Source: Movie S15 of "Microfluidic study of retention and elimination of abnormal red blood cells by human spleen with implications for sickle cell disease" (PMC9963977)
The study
The authors built an oxygen-controlled spleen-on-a-chip to study how red blood cells are held back and eliminated. In its M-Chip module, macrophages of the human THP-1 line are cultured on the floor of a blood channel; a gas channel above, separated by a gas-permeable membrane, sets the oxygen level. Red cells (SS) come from patients with homozygous sickle cell disease.

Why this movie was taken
It belongs to experiments in which SS red cells and macrophages were kept together without oxygen for 30 min, then the gas was switched back to oxygenated. It follows a sickled red cell taken up by a macrophage. Single panel, greyscale transmitted light, no fluorescent label. The caption says it is sped up 64×; no clock or scale bar is visible in the two frames checked. It is unsure whether the file includes time before the gas switch, and when that switch falls.

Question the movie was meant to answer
What happens to a sickled red cell inside a macrophage when oxygen is returned?

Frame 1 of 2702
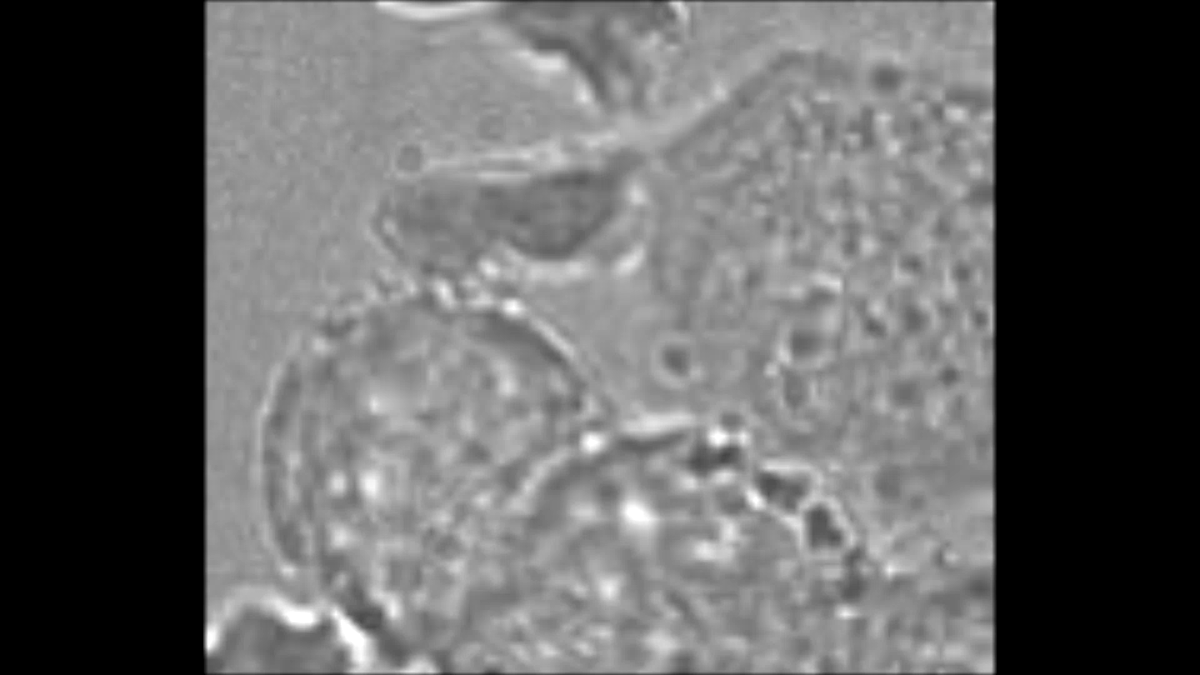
THP-1 macrophages here stand in for the splenic macrophages that clear abnormal red cells, and they share the channel floor with red cells from a sickle cell patient. Without oxygen, haemoglobin S polymerises into stiff fibres that deform the red cell. Oxygen binding favours disassembly of the fibres, so a free sickled cell can regain its shape if its membrane allows. A macrophage normally binds an altered red cell through surface receptors, draws it in by actin-driven engulfment, and degrades it in a phagosome that fuses with lysosomes. The experiment asks whether returning oxygen can still unsickle a cell already inside, and what digestion then does to it.

At the start, two rounded, granular macrophages lie pressed together beside a broad, thinly spread cell full of vesicles, probably another macrophage. The spread cell already reaches the red cell: its thin border runs down along the red cell's channel side, while its granular body still lies a little way off. The red cell itself is probably the dark, smooth, haemoglobin-rich part; a paler sleeve tapers from it over the top of one rounded macrophage and may be macrophage membrane rather than red cell. Capture has therefore begun, but one frame cannot show enclosure. The jagged margin of another red cell at the edge of view is consistent with sickling in low oxygen, without proving it.

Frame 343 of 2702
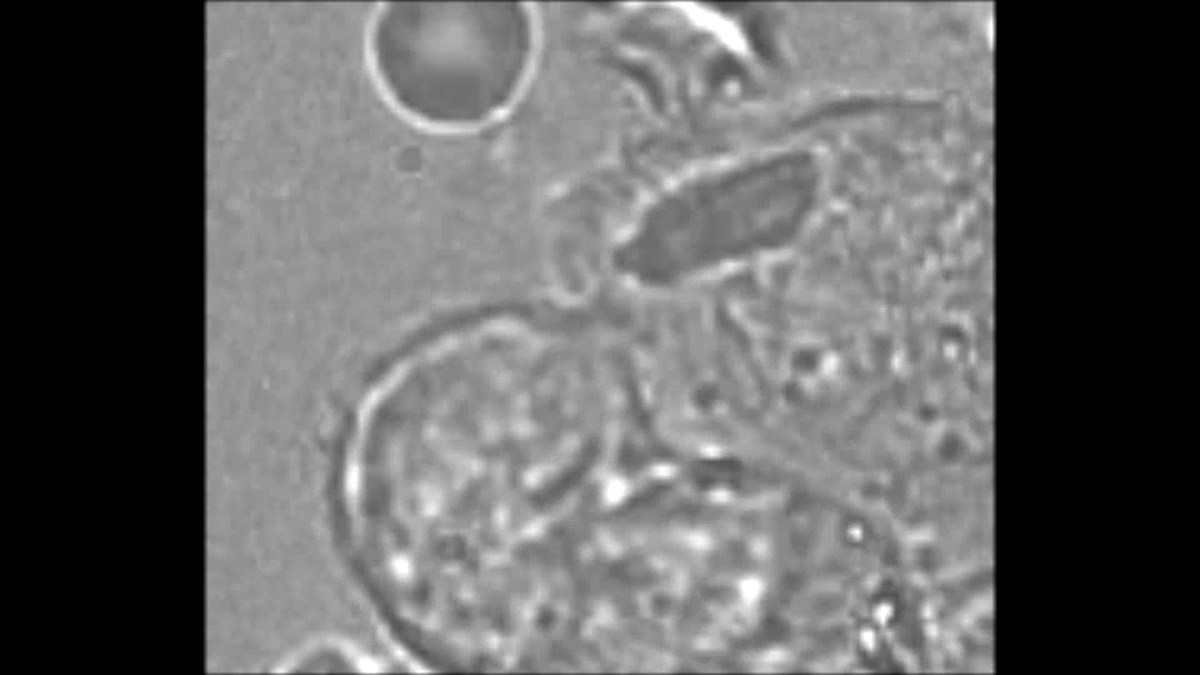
The spread macrophage now appears to be taking up the red cell, which suggests that its capture has progressed from early contact toward engulfment. Its granular cytoplasm closes the gap that lay beside the red cell, and the pale sleeve becomes a ruffled lobe that shrinks against the red cell's free end. Actin-driven protrusions probably made this cup, but transmitted light cannot show whether it has sealed.

The red cell is first a compact oval, then, from about frame 280, lengthens by roughly a third and becomes straight-sided and angular. Haemoglobin S polymerising would produce that rigid shape, so oxygen is probably still low; squeezing or stretching by the macrophage could also contribute. A second red cell comes briefly into full view, jagged like a holly leaf, with points directed toward the spread macrophage's border, which fits low oxygen too. A nearby free red cell is round, but it settles nothing about oxygen because SS cells differ in how readily they sickle.

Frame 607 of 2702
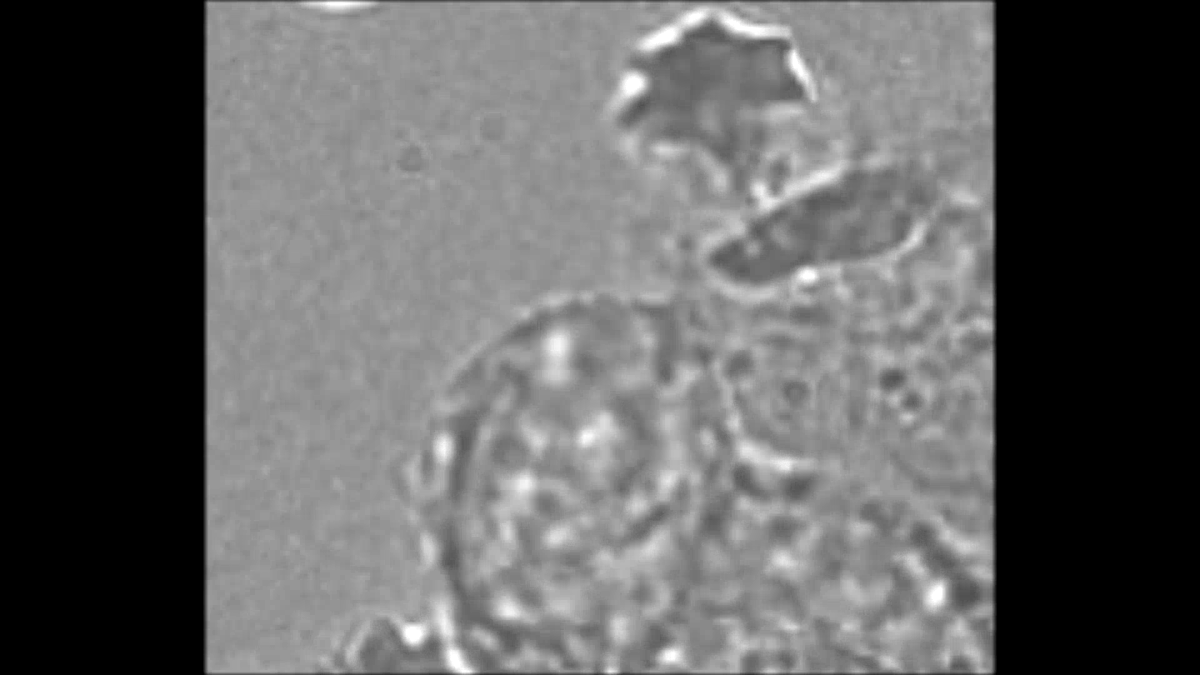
The captured red cell stays angular through this interval and lengthens by about another tenth as it narrows, so there is no sign yet of the rounding that oxygen-driven polymer disassembly might allow. Polymer still growing along the cell, or the spread macrophage stretching it, could do this. It still tapers at the end facing open channel. Its other end is sharp and blunt midway but fades into the spread macrophage's cytoplasm at the close as the focus changes, so deeper engulfment cannot be read from it. A distinct rim persists along both sides, but this could be an optical edge and does not prove a sealed phagosome.

The ruffled lobe at its exposed tip shrinks away, probably as the macrophage remodels its actin-rich edge.

The jagged red cell comes back fully into view. Several dark points run without a break from its body down to the captured cell's margin, so they are probably its own spikes, stiffened by haemoglobin S fibres, rather than macrophage processes, although fine macrophage protrusions may mingle with them. Its persistent spikes agree with low oxygen, although a reversal still under way, or fixed membrane damage, would look the same.

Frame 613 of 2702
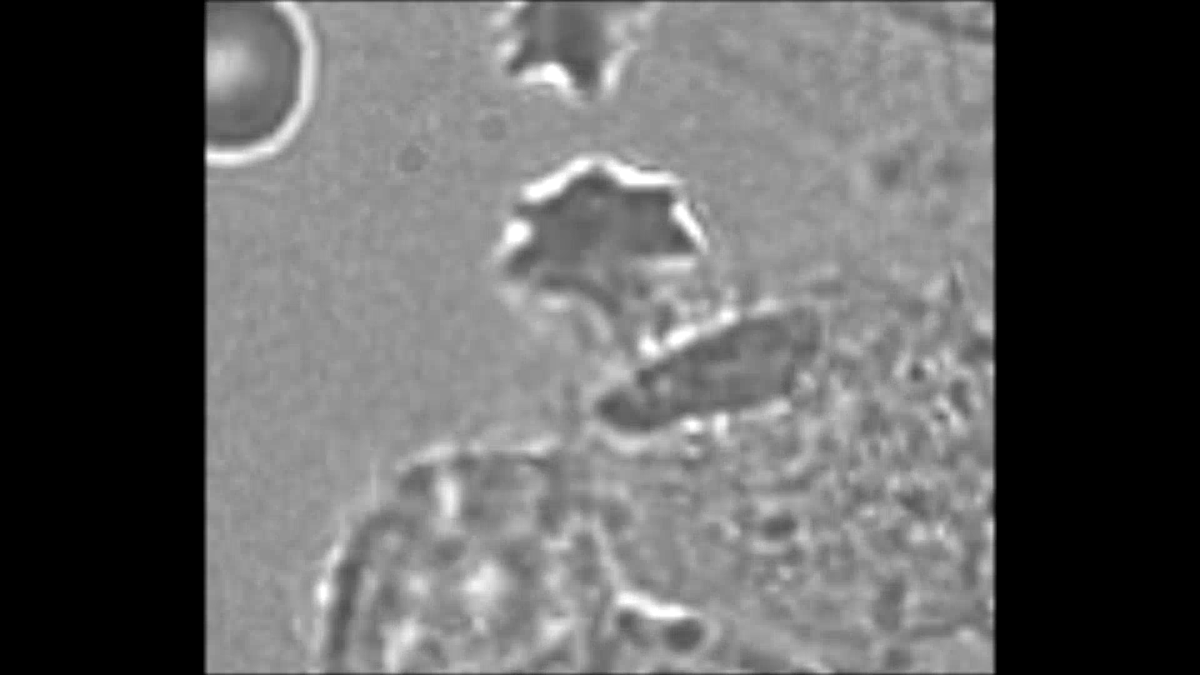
The cells did not visibly change over these few frames. The captured red cell, the jagged red cell and the rounded macrophage all shift together because the field of view was moved, so this is not migration or flow. The captured cell stays long, straight-sided and tapered, with a distinct, blunt inner end, which means its haemoglobin S has not visibly released the cell from its rigid shape.

The wider view shows that sickling differs from cell to cell. A second spiky red cell lies near the first, while the round red cell keeps a smooth outline and a paler centre under presumably the same gas. The spiky pair suggests that polymer persists and oxygen is still low, or has only just returned. The round cell probably carries more fetal haemoglobin or less concentrated haemoglobin S, both known to hinder polymerisation.

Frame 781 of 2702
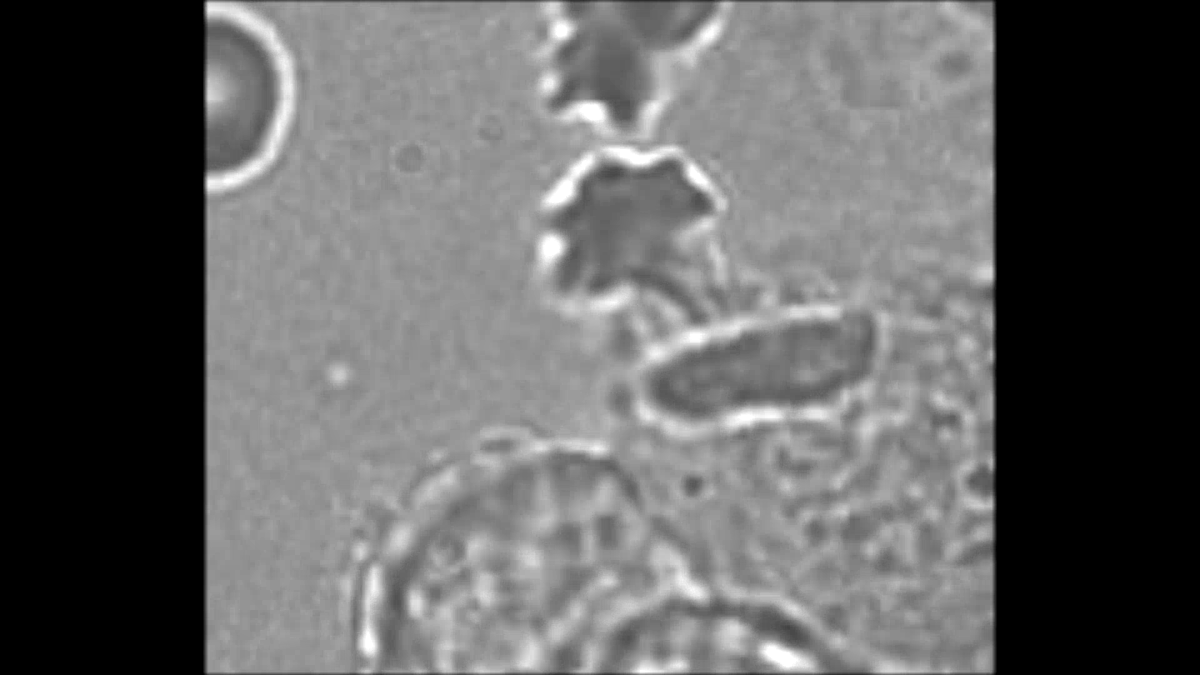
The captured red cell still holds a rod shape, so its haemoglobin S has not visibly given way to recovery. Its exposed end has become blunter and the whole cell has swung slightly. Pulling by the spread macrophage could do this, while early polymer loosening is a weaker guess because the cell has not clearly shortened or rounded. A continuous rim now surrounds it, but focus changes too, so this does not prove a closed phagosome.

The jagged red cell keeps its spikes, though their arrangement shifts, as a stiff cell tilting would show. A dark, curved strand persists between it and the spread macrophage's border. It is continuous with the red cell's body, which favours a drawn-out spike held at its tip, though a macrophage tether lying along it cannot be excluded.

The other spiky cell wavers, then ends closer to the jagged one, with a smoother dark cell beside it. It is probably loosely held and jostled rather than captured. The free round cell stays round.

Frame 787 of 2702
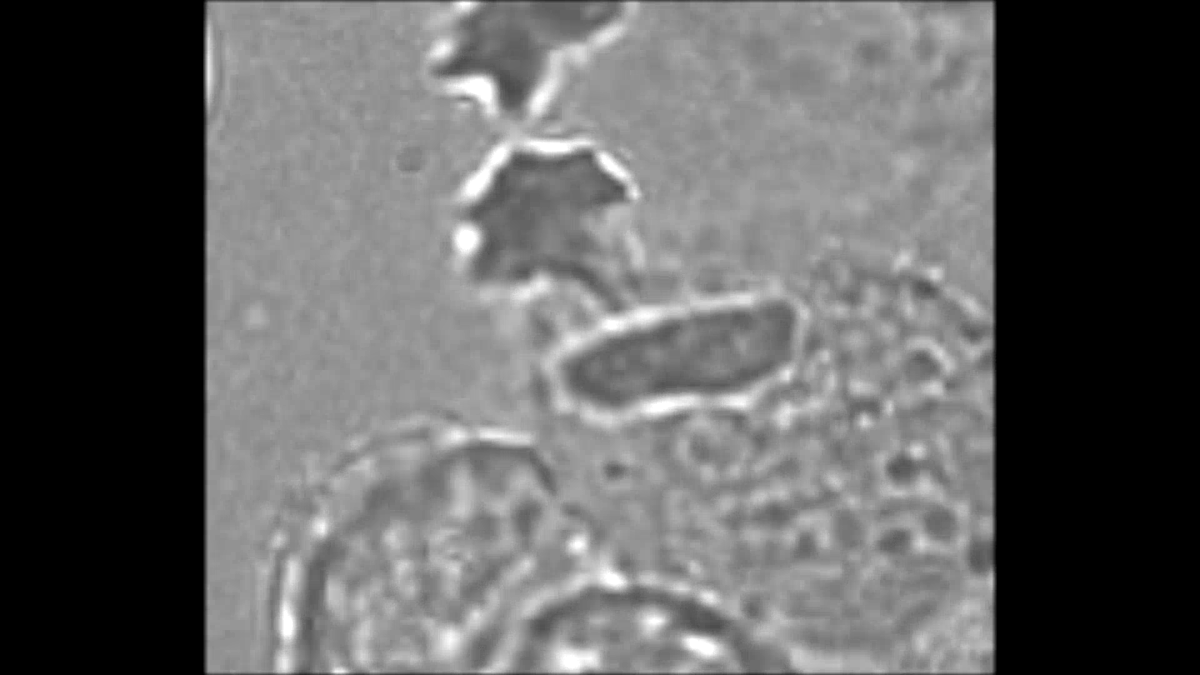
The red cells and macrophages did not visibly change their state over these few frames. The field of view was moved again, carrying the captured red cell, the jagged red cell and the rounded macrophages along together, so this is neither flow nor crawling. The captured cell keeps its rod shape and the jagged cell its spikes, so neither shows the recovery that loss of haemoglobin S polymer could allow. The neighbouring spiky cell shifts slightly against the jagged one, in keeping with a loose hold.

The new view shows more of the spread macrophage. Its granular, vesicle-rich body meets the captured cell's inner end, while the rest of that cell lies along the thinner periphery. If it is enclosed, it probably sits in an early, peripheral phagosome. Some of the round vesicles nearby may be endosomes or lysosomes that could later fuse with it, but none is seen doing so, and the red cell's dark, sharply outlined body shows no clear sign of digestion yet.

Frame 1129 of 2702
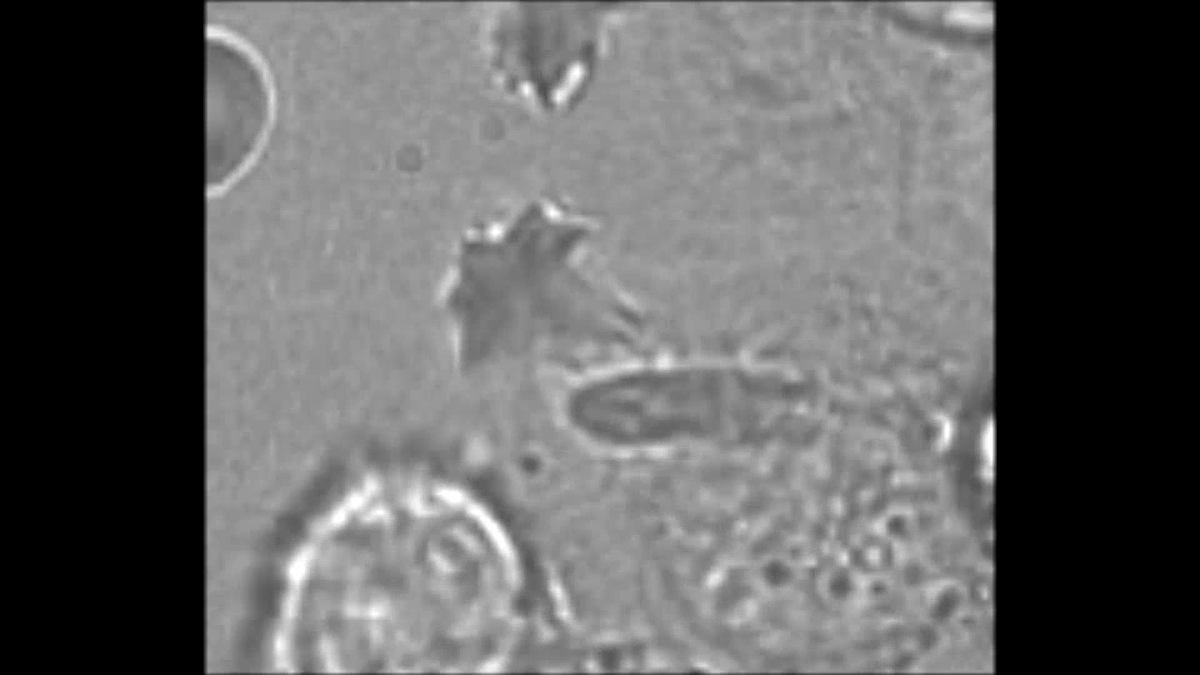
The captured red cell has still not unsickled: it keeps its rod shape while swinging until it lies nearly level along the spread macrophage's periphery. Its inner end fades and sharpens repeatedly as focus drifts, so the blurred end now is not evidence of digestion or deeper engulfment. Persisting haemoglobin S polymer best explains the rod, although a tight macrophage cup could also constrain it.

The jagged red cell stays at about the same short distance from the captured cell, and its macrophage-facing side is drawn into several roughly parallel points. These run continuously from its body, supporting spikes of the red cell rather than macrophage tethers. Polymer bundles probably stiffen the points, and adhesion may be stretching them; uptake is not visible.

The other spiky cell tumbles, nears the jagged one, then separates, keeping spikes throughout. It is stiff and not firmly held. With no cell visibly recovering, low oxygen still fits, without fixing the gas switch. Late in the interval a thick, refractile cell edges in over the far side of the spread macrophage.

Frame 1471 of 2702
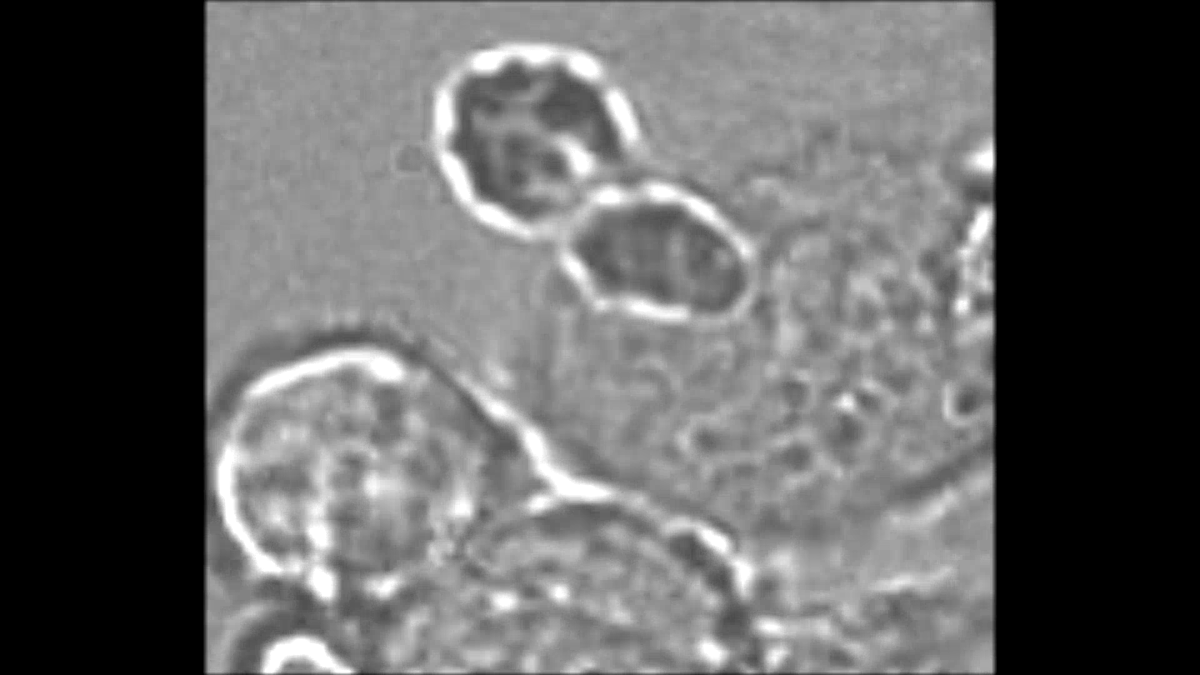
Oxygen has most likely returned, because the captured red cell and its jagged neighbour begin to lose their sickled shapes within a few frames of each other, just after frame 1251, having held them until then. Oxygenated haemoglobin S leaves its fibres, so they melt and the elastic membrane skeleton can pull the cell back. The neighbour draws in its long points and rounds within about 25 frames, while the captured cell takes about 100 frames to shorten by some 40%, from a rod, through a tapered body, to a compact oval. Polymer, rather than a tight macrophage cup, is therefore the likely main cause of the rod, and capture does not block unsickling, though the macrophage's hold may slow it.

Withdrawal of the neighbour's points supports their red cell origin; a brief thread toward the rounded macrophage also disappears. Its edge stays scalloped and its interior mottled, perhaps from lasting membrane damage or incomplete recovery, and it ends touching the captured cell. The loosely held spiky cell leaves the view just before the recovery starts, in keeping with its weak attachment, so its response cannot be followed.

After about frame 1356 the captured cell changes little. It remains dark and outlined, with no clear digestion, and closure of a phagosome is still unproven.

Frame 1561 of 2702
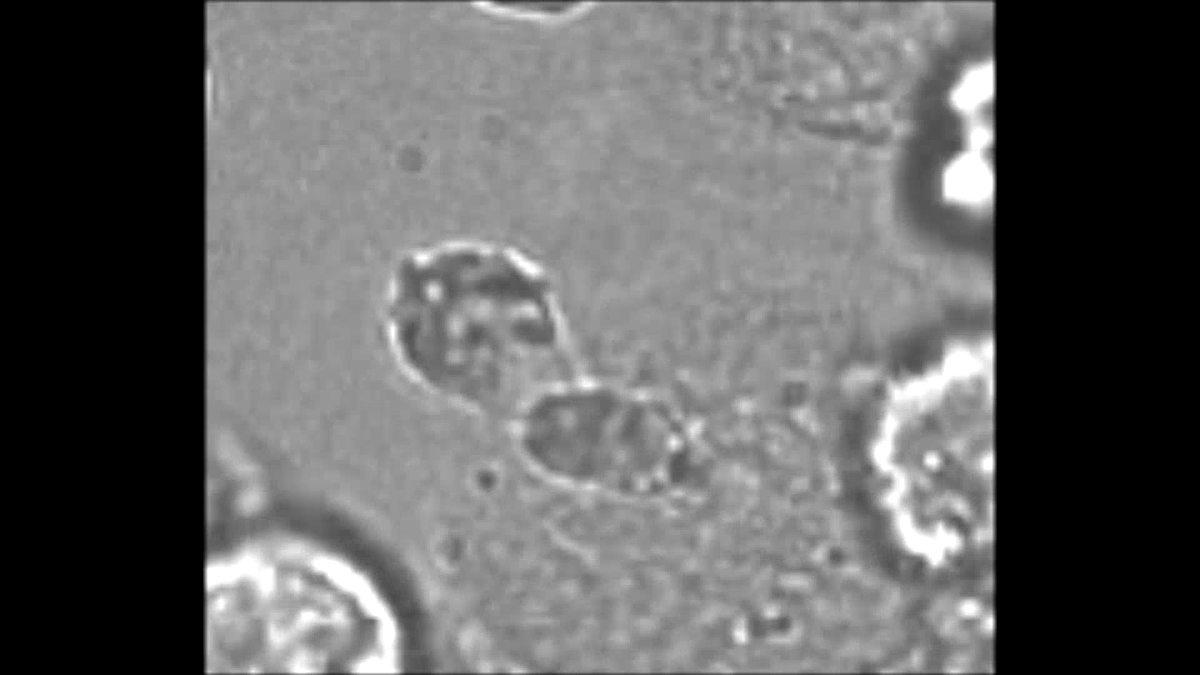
The captured red cell stays compact after unsickling, and the spread macrophage may now be moving from holding it to processing it. The cell's outer end keeps a smooth oval outline, while a dark knob appears at its inner end about two-thirds of the way through, then gives way to a cluster of dark and bright granules. Macrophage vesicles, possibly lysosomes, gathering there to fuse with a phagosome would look like this; so would a shed piece of red cell, or vesicles lying above or below it. The body is still intact, and its weaker rim reflects a focus change, so digestion is not established.

The jagged neighbour stays mottled and scalloped, and does not recover further. Its side facing the captured cell is paler and tapers into the contact, as if adhesion were stretching a softened membrane; uptake is not visible.

A bright line divides the rounded macrophage's interior for a while, perhaps a fold or a lobed nucleus; no division is seen.

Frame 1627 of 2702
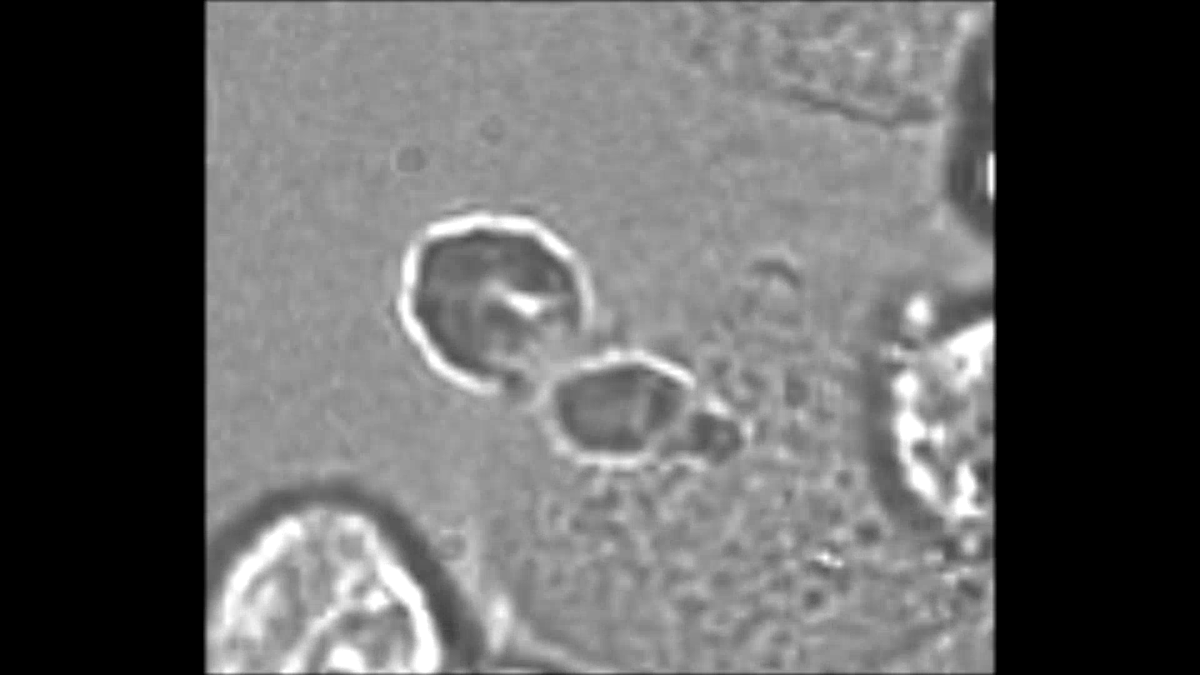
The spread macrophage is probably constricting its captured red cell, setting off a small piece at the inner end. The knob there becomes a discrete, round, dark body, briefly set apart from the main cell by a pale gap, while the main cell is left clearly shorter and cleanly outlined. Squeezing of dark contents into a lobe, with a fine neck still joining the two, would fit; so would a fragment pinched off by macrophage pulling, while a macrophage vesicle pressed against the cell remains possible. The main body stays dark, so bulk haemoglobin loss is not visible.

The jagged neighbour recovers further: its scallops smooth toward a round outline and its mottling resolves into one pale streak. Residual polymer was probably still melting and the membrane relaxing, although refocusing sharpens its rim. A small dark granule comes to lie at the contact between the two cells.

The rounded macrophage's edge bulges, its rim opens as granular cytoplasm moves in, then a smooth rim re-forms. This resembles a bleb whose actin cortex is rebuilt, not uptake.

